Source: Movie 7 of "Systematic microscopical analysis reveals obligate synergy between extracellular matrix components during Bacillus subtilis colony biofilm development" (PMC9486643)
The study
The authors grow colony biofilms of strain NCIB 3610 and matrix-gene deletion mutants on MSgg agar at 30 °C, film them by confocal microscopy at several stages and positions, and ask what each matrix component contributes.

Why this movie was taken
It compares NCIB 3610 (left panel) with a bslA deletion mutant (right panel), which lacks the colony-coating hydrophobin-like protein BslA. Bright signal, in greyscale, is constitutive GFP; about 20% of the founding cells carry it and the rest are unlabelled, to give contrast. The printed clock runs from 12h:0m to 26h:42m after cell deposition, about 18 min per distinct frame. Scale bar 100 µm. Unsure: file order suggests the 0-10 h series, but the clock fits the series begun at 12 h next to the expanding edge, filmed either at the biofilm-agar or the biofilm-air interface; the agar side seems likelier. In that series the colony exterior is probably to the right.

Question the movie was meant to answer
How does the biomass near the colony edge move and change over time, and does this differ without BslA?

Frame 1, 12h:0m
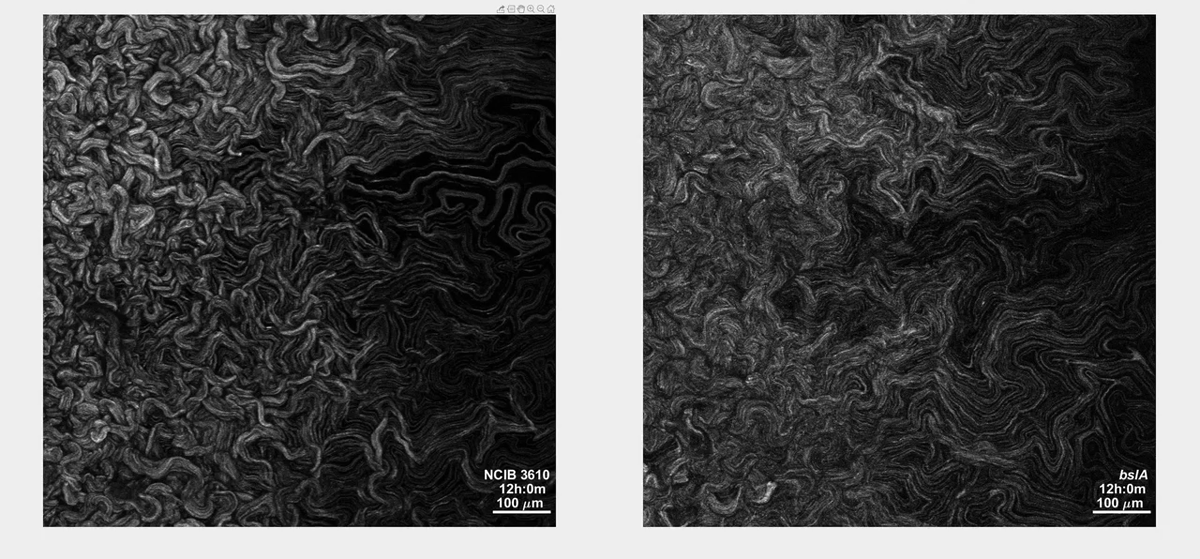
Both colonies are growing as mats of cell chains. *B. subtilis* cells in a biofilm switch off motility and stay joined end to end after division, embedded in a matrix of exopolysaccharide and TasA fibres, while BslA assembles into a water-repellent coat at the colony surface. Chains that elongate while held by neighbours, matrix and agar come under compression and buckle, and the colony edge spreads as the biomass grows and the matrix swells. Constitutive GFP marks descendants of about a fifth of the founders, so it reports lineage and position, not matrix expression; dark areas can hold unlabelled cells.

At 12 h, wild-type cells toward the colony interior already lie in thick, tightly looped bundles, consistent with chains that have buckled and folded for hours. Toward the probable outer edge the bundles thin into longer strands, many running outward, with a few isolated labelled chains meandering through mostly unlabelled biomass. The *bslA* mutant also makes and folds chains, so BslA is not needed for either, but its strands look finer and form looser swirls with fewer thick cords. That may reflect weaker bundling, or simply a different depth or distance from the edge. The coming hours test whether loss of BslA changes how this mat moves, packs and persists.

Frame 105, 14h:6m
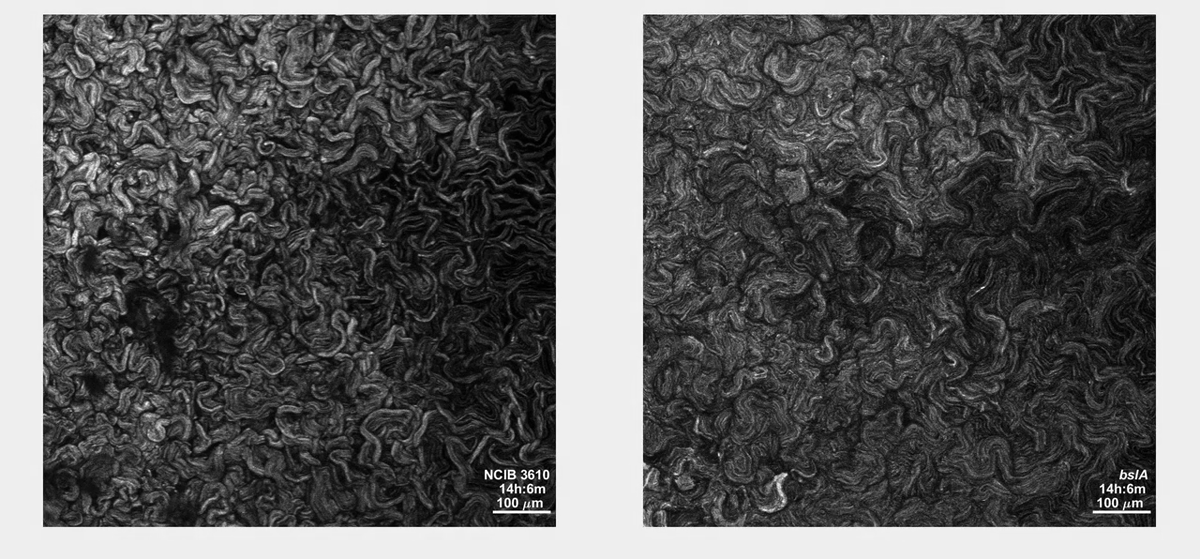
Interior wild-type biomass pushes outward into a mat that is not yet moving, so the region between is compressed and folds. In these two hours interior bundles travel about 95 µm, speeding up from roughly 33 to 50 µm/h, while the outermost biomass shifts only about 15-25 µm, nearly all of it before 13h, and then almost stops. The fast-moving zone spreads outward and reaches mid-field by about 13h:30m. Outward-running strands shorten into zigzags and then tight loops, and the sparse meandering chains crumple largely in place. Chains that grow against friction are known to buckle this way (PMC6533293).

The *bslA* mutant folds its outer strands and forms thicker, rounded interior whorls with far less transport, about 10-15 µm over most of the field and about 25-30 µm farthest out. BslA is therefore not required for folding, and the looser swirls of 12 h partly reflected an earlier stage.

Dark patches open among wild-type interior bundles from about 12h:36m, enlarge until 13h:30m, then partly fill. The mutant shows none as clear. Their quick, partly reversible appearance suggests biomass leaving the focal plane, perhaps by lifting, rather than overgrowth by unlabelled cells; local death or loss of GFP signal remains possible.

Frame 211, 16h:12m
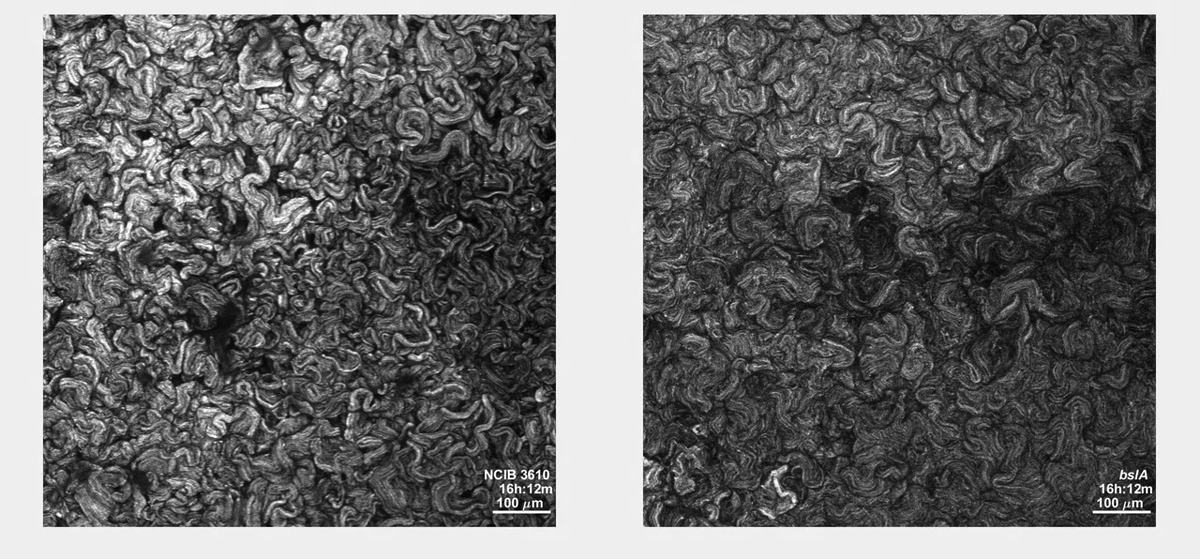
Fast outward motion now sweeps through the rest of the wild-type mat. At 14h:6m the outermost biomass is nearly still (about 7 µm/h) while the interior moves at about 50 µm/h; by 15h:18m the outer part has caught up, and by 16h it leads at about 70 µm/h. Over the interval bundles travel roughly 85-120 µm, most at mid-field, with loops increasingly preserved. A stage shift would move all parts together, so this staggered start points to pushing from behind, probably by growth and matrix swelling transmitted through linked chains. As the outer part catches up, compression ends, its last zigzags close into loops, and folding is largely set.

The *bslA* mutant also folds its last outward strands into compact whorls, but transport stays small: about 10-15 µm from mid-field outward and almost none in the interior. BslA loss might reduce outward transport, but position could also explain this.

The mutant opens dark patches around mid-field, clear by about 14h:42m, so the earlier apparent wild-type specificity was at least partly timing. In the largest wild-type patch, which moves with its neighbours, a folded bundle becomes distinct from 14h:24m. That favours local lifting and partial return to focus over death.

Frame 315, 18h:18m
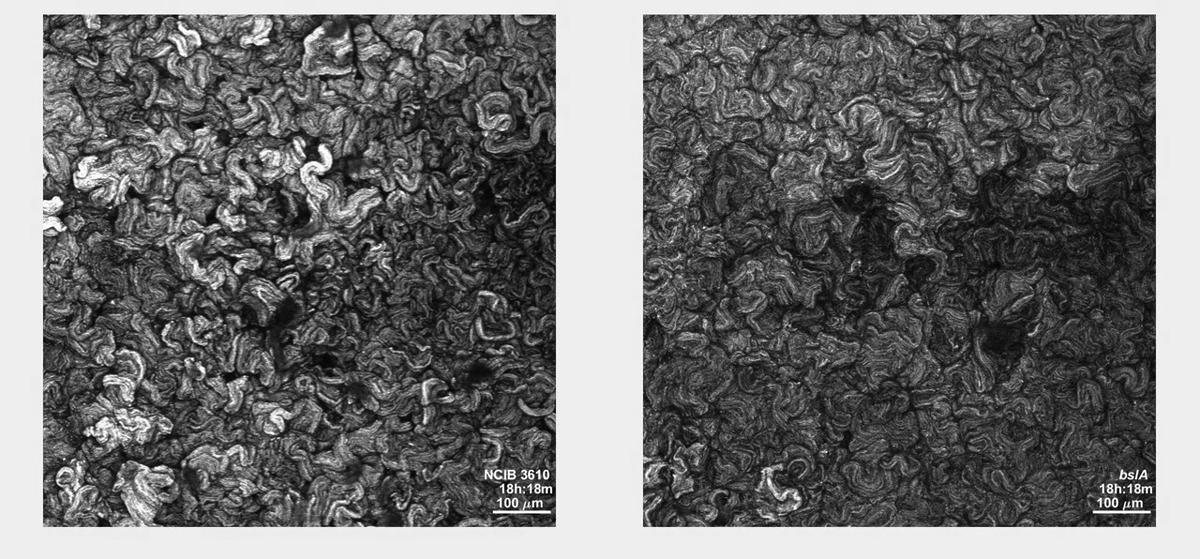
The wild-type mat flows toward the probable edge as a graded, cohesive sheet. Folded bundles keep their shapes while travelling about 80 µm in the far interior, 110 µm at mid-field and 135 µm farther out, roughly 40 to 65 µm/h. Now that the outside leads, the mat is being extended along the flow by about 4% per hour instead of compressed. Uniform stage drift cannot stretch a mat, so outward expansion driven by growth and probably matrix swelling is favoured.

The wild-type signal rises and falls by about a third between successive views. At 18h:0m most biomass brightens; by 18h:18m it dims again while several whole folded bundles stay much brighter than their neighbours. That is too fast for folded bundles to change GFP content together, so a change in height relative to the focal plane is likelier.

The *bslA* mutant hardly moves overall, but its interior begins to slip back inward by about 6 µm while its outer biomass advances about 14 µm. The motion is small, yet opposite directions within one field cannot be uniform drift. Folds tighten in place, and beside one outer bundle a dark hollow deepens from about 16h:48m, probably by local lifting. Folding and buckling continue without BslA, with far less transport at this position.

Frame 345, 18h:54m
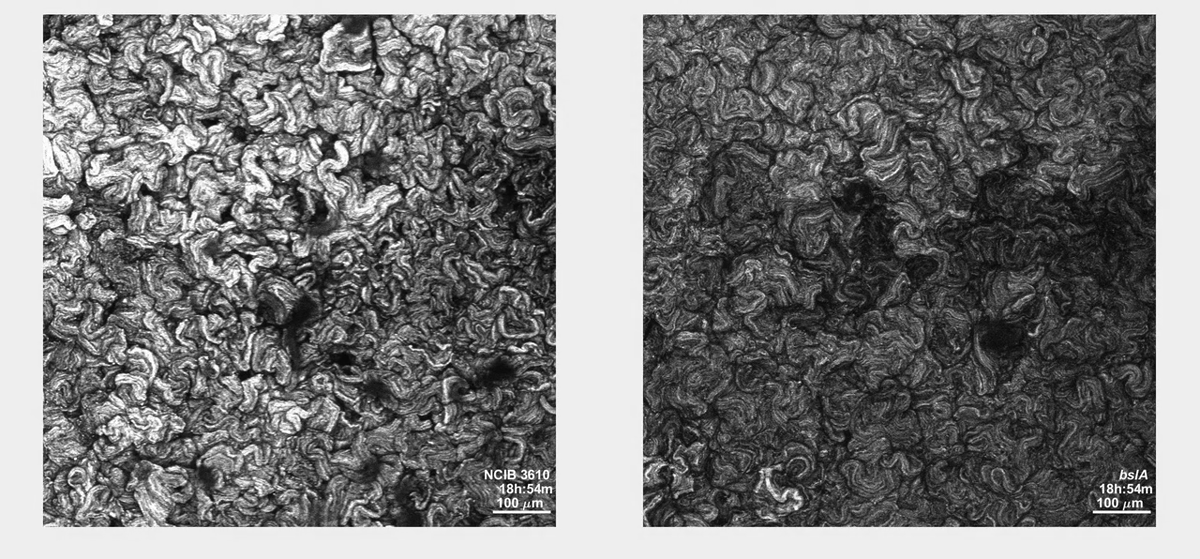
The wild-type mat keeps flowing outward at about its earlier pace. In 36 minutes folded bundles travel about 20 µm in the far interior, 30 µm at mid-field and 36 µm farther out and keep their shapes, so a cohesive expanding sheet remains the best reading.

Most wild-type biomass brightens by more than a third from its low at 18h:18m, strongest toward the interior, and the bundles that stood out at 18h:18m blend with their neighbours. This resembles the swings between successive views in the previous two hours, and bundles once again change relative to the biomass beside them. A small shift in the mat's height relative to the focal plane fits both features. Denser packing or altered GFP content or maturation, which needs oxygen, would have to arise very quickly, and a change in illumination or detection could add to the general rise. Meanwhile the dark patch nearest the outer edge enlarges, probably because more of the mat there lies out of the plane.

The *bslA* mutant neither brightens comparably nor moves far. Its whorls and hollows hold their positions, so its mat is nearly stationary here.

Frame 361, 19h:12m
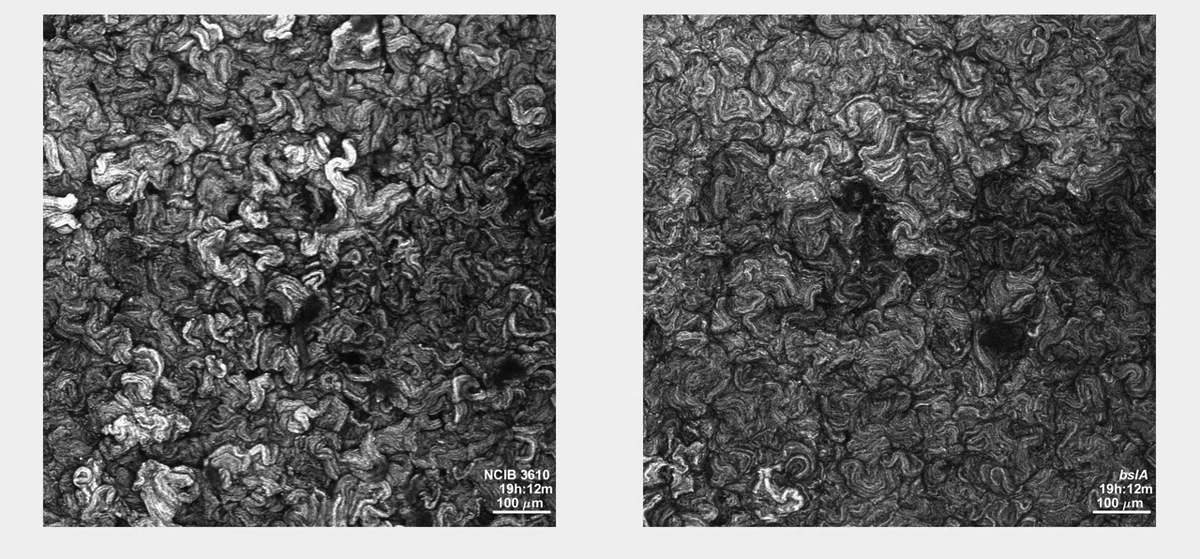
The wild-type mat keeps expanding outward as a cohesive sheet while its sheet-wide brightening reverses. Recognisable folds keep their shapes and travel roughly 10 µm in the far interior and 16-18 µm farther out in 18 minutes, so the flow stays graded and at most slightly slower.

Most wild-type biomass dims by more than a quarter, but a subset of whole folded bundles stays bright. GFP is stable, and 18 minutes of growth could dilute it only modestly, so this rapid reversal argues against a rise in GFP content or maturation and against lasting denser packing. Brief movement of the mat in height fits better, because a plain detection change would dim all bundles alike; the persistently bright bundles may sit at a different height or belong to lineages with more GFP.

The *bslA* mutant's whorls and hollows hardly change, so its mat remains nearly stationary here.

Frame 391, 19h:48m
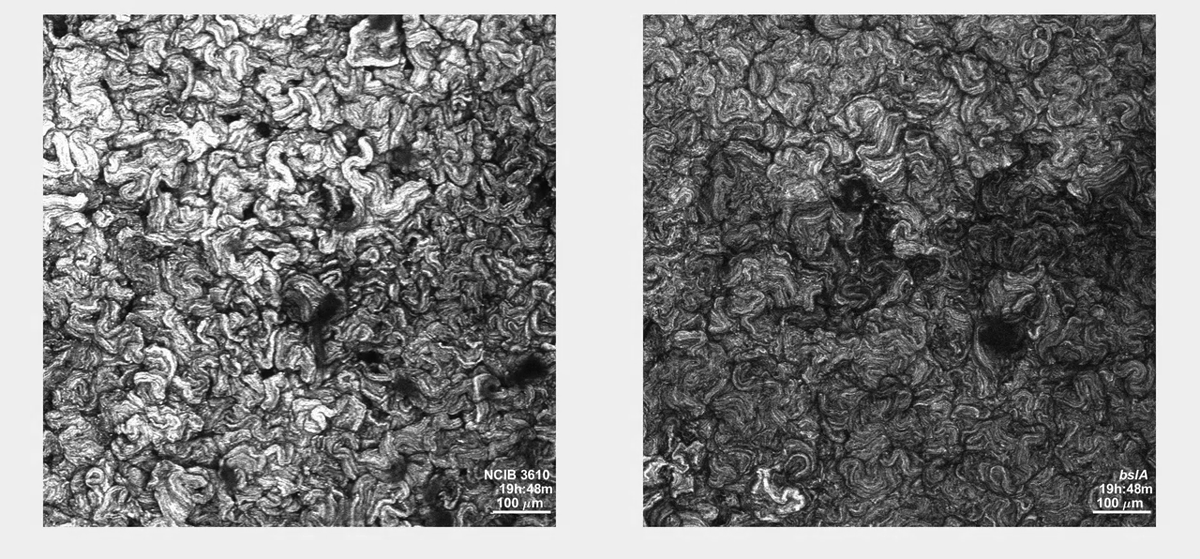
The wild-type mat is still expanding outward as a graded, cohesive sheet. In 36 minutes, folded bundles travel about 20 µm in the far interior and 28-36 µm from mid-field outward with their loops intact, so the pace matches the previous interval. Dark patches ride along with their neighbours, which fits lifted pockets embedded in the sheet.

The sheet-wide brightening returns, modestly at 19h:30m and strongly by 19h:48m, again mostly toward the interior. At 19h:30m the bundles that stood out at 19h:12m dim while their neighbours brighten; about a quarter of the biomass changes against the general trend. Such a quick exchange makes a stable lineage difference in GFP, which I suggested earlier, unlikely, and a uniform detection change could not produce it alone. Small shifts in the mat's height relative to the focal plane, sampling differently raised bundles, are the likelier cause.

The *bslA* mutant's whorls and hollows barely change, so its mat remains nearly stationary at this position.

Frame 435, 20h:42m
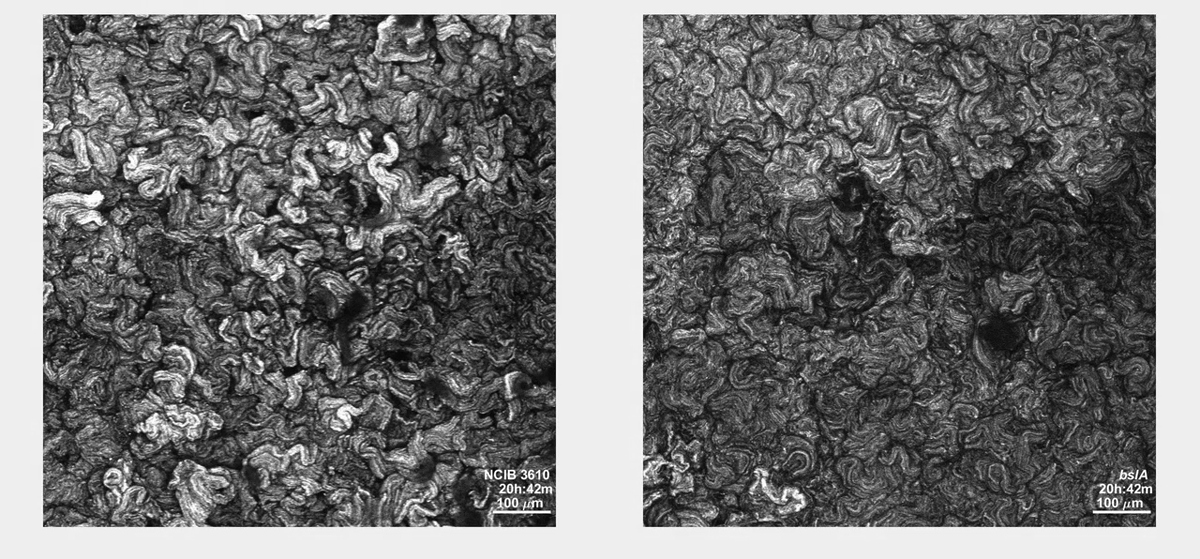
The wild-type mat keeps expanding outward as a cohesive, graded sheet at an essentially unchanged pace. Over 54 minutes, folded bundles travel about 20-30 µm in the far interior and 40-48 µm from mid-field outward, with their loops still recognisable, so growth and probably matrix swelling still drive transport rather than new folding.

The wild-type signal dims slightly at 20h:6m, rises strongly at 20h:24m and falls again by 20h:42m. At the bright moment the dark patches also widen and blur, then shrink back. The curved bundle beside a mid-field patch is partly lost at 20h:24m, then stands out clearly. Opposite changes in neighbouring regions, reversing within 18 minutes, fit relief in the mat shifting against the focal plane better than death, GFP turnover or a gain change alone. The patches are therefore probably raised pockets, and their momentary enlargement need not mean new detachment.

The *bslA* mutant's whorls and main hollows hold position, so its mat remains nearly stationary here.

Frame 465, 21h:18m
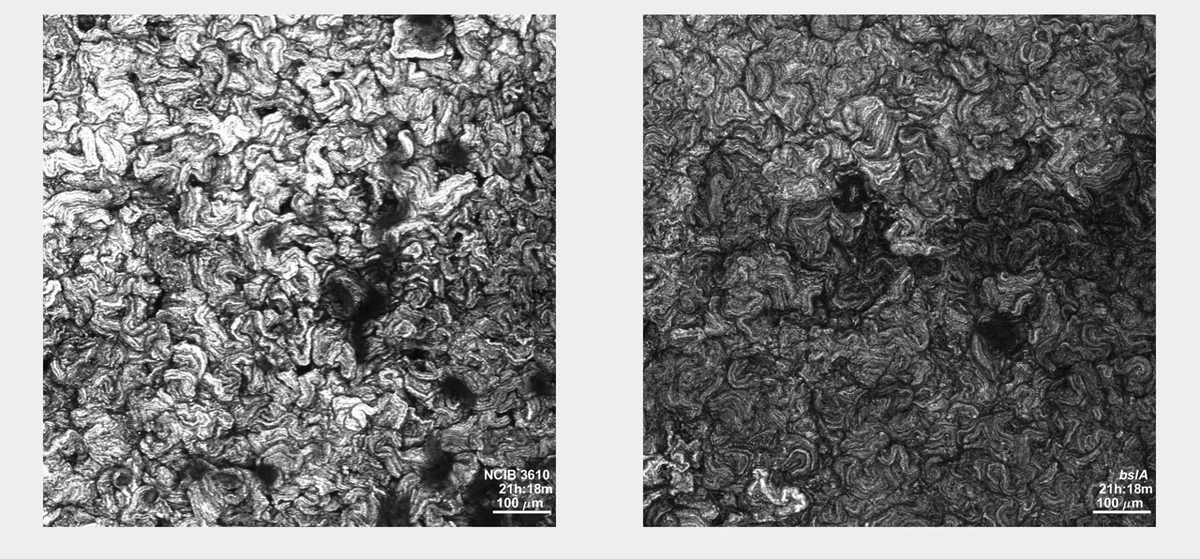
The wild-type mat keeps expanding outward as a cohesive, graded sheet, but it is beginning to slow. In 36 minutes folded bundles travel about 16 µm in the far interior and 23-30 µm from mid-field outward with their loops preserved, which is 27-50 µm/h against 35-59 µm/h over the previous 54 minutes. Growth and probably matrix swelling still push it; whether they are weakening or resistance ahead is rising cannot be told from this step.

The signal exchanges again: by 21h:0m the standout bundles fade while their neighbours brighten, and by 21h:18m most biomass is bright as the blurred dark patches widen, especially toward the outside. A dark spot reopens within a folded bundle near mid-field that looked nearly intact at 20h:42m. The same piece of mat was dark at 13h:12m, 17h:6m and 20h:24m and filled in between, so this fits a displaced fold repeatedly leaving the focal plane better than new detachment or death.

The *bslA* mutant's whorls and hollows still hold position, with no comparable exchange of signal.

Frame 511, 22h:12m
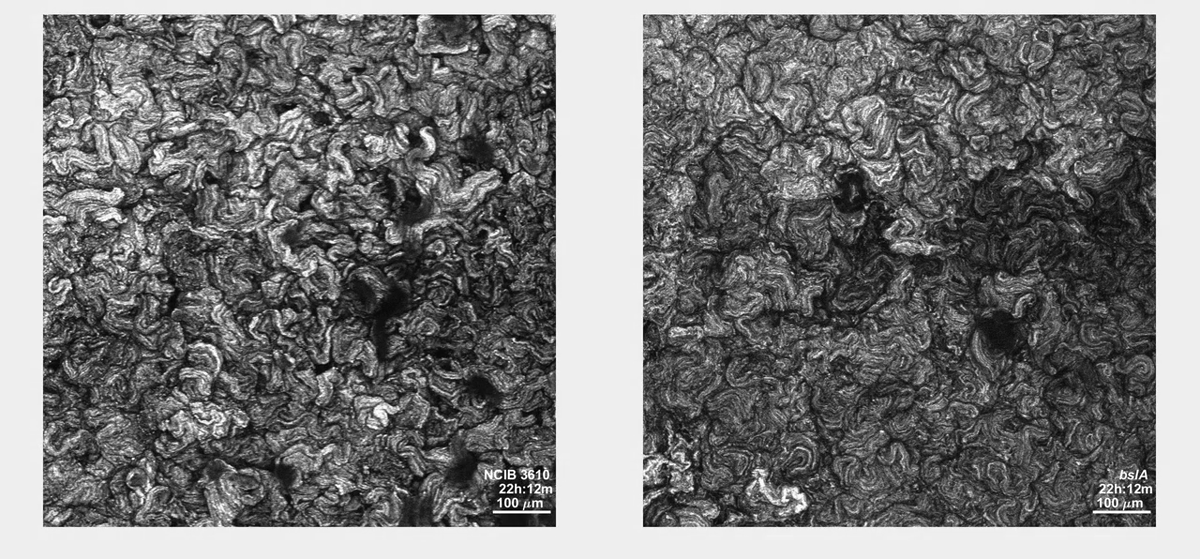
The wild-type mat keeps expanding outward as a cohesive, graded sheet. In 54 minutes, folded bundles travel roughly 23-33 µm in the interior half and about 40 µm farther out (25 to 47 µm/h), so the pace is only slightly below the previous interval, and their preserved loops show little new folding.

The dark spot that reopened within a mid-field bundle at 21h:18m persists and rides along with its neighbours, though it is fainter at 22h:12m. That fits a fold held out of the focal plane more than momentary defocus, but detachment from the agar is unproven. Most wild-type biomass dims by 21h:36m, returns fully to its earlier brightness by 21h:54m, then dims by about a quarter by 22h:12m. Meanwhile the blurred outer patches shrink and a few bundles beside a mid-field patch stand out, again fitting relief shifting against the focal plane.

The *bslA* mutant's whorls and main hollows hold position. Its strands look modestly brighter and clearer at 22h:12m, perhaps from a smaller height shift, but this single step shows no outward transport.

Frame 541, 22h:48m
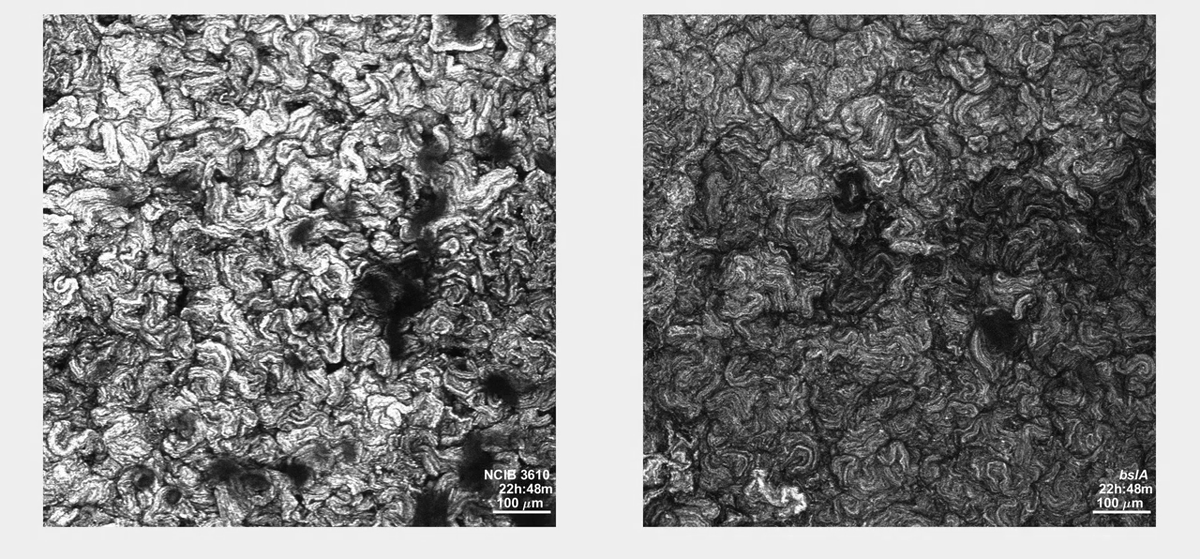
The wild-type mat keeps expanding outward as a cohesive, graded sheet, a little slower again. In 36 minutes its bundles travel roughly 13-16 µm in the interior and 19-25 µm farther out with loops intact, or 21 to 43 µm/h against 25 to 47 µm/h in the previous interval, so growth and probably matrix swelling still drive transport with a declining effect.

Most wild-type biomass brightens, modestly by 22h:30m and strongly by 22h:48m. Meanwhile the mid-field patch spreads over the curved bundle inside it, and the gap beside a hooked bundle darkens and blurs. The flatter mat and the displaced folds again change in opposite directions, which fits relief shifting against the focal plane. Several of these patches now lie in a rough line across the direction of flow. That could mark an early buckle under outward compression, but the mat is being extended along the flow here, other patches do not follow this line, and earlier widenings reversed.

The *bslA* mutant's whorls and hollows stay in place. Its modest brightening at 22h:12m has already faded, so that was a brief fluctuation rather than a lasting change in the cells.

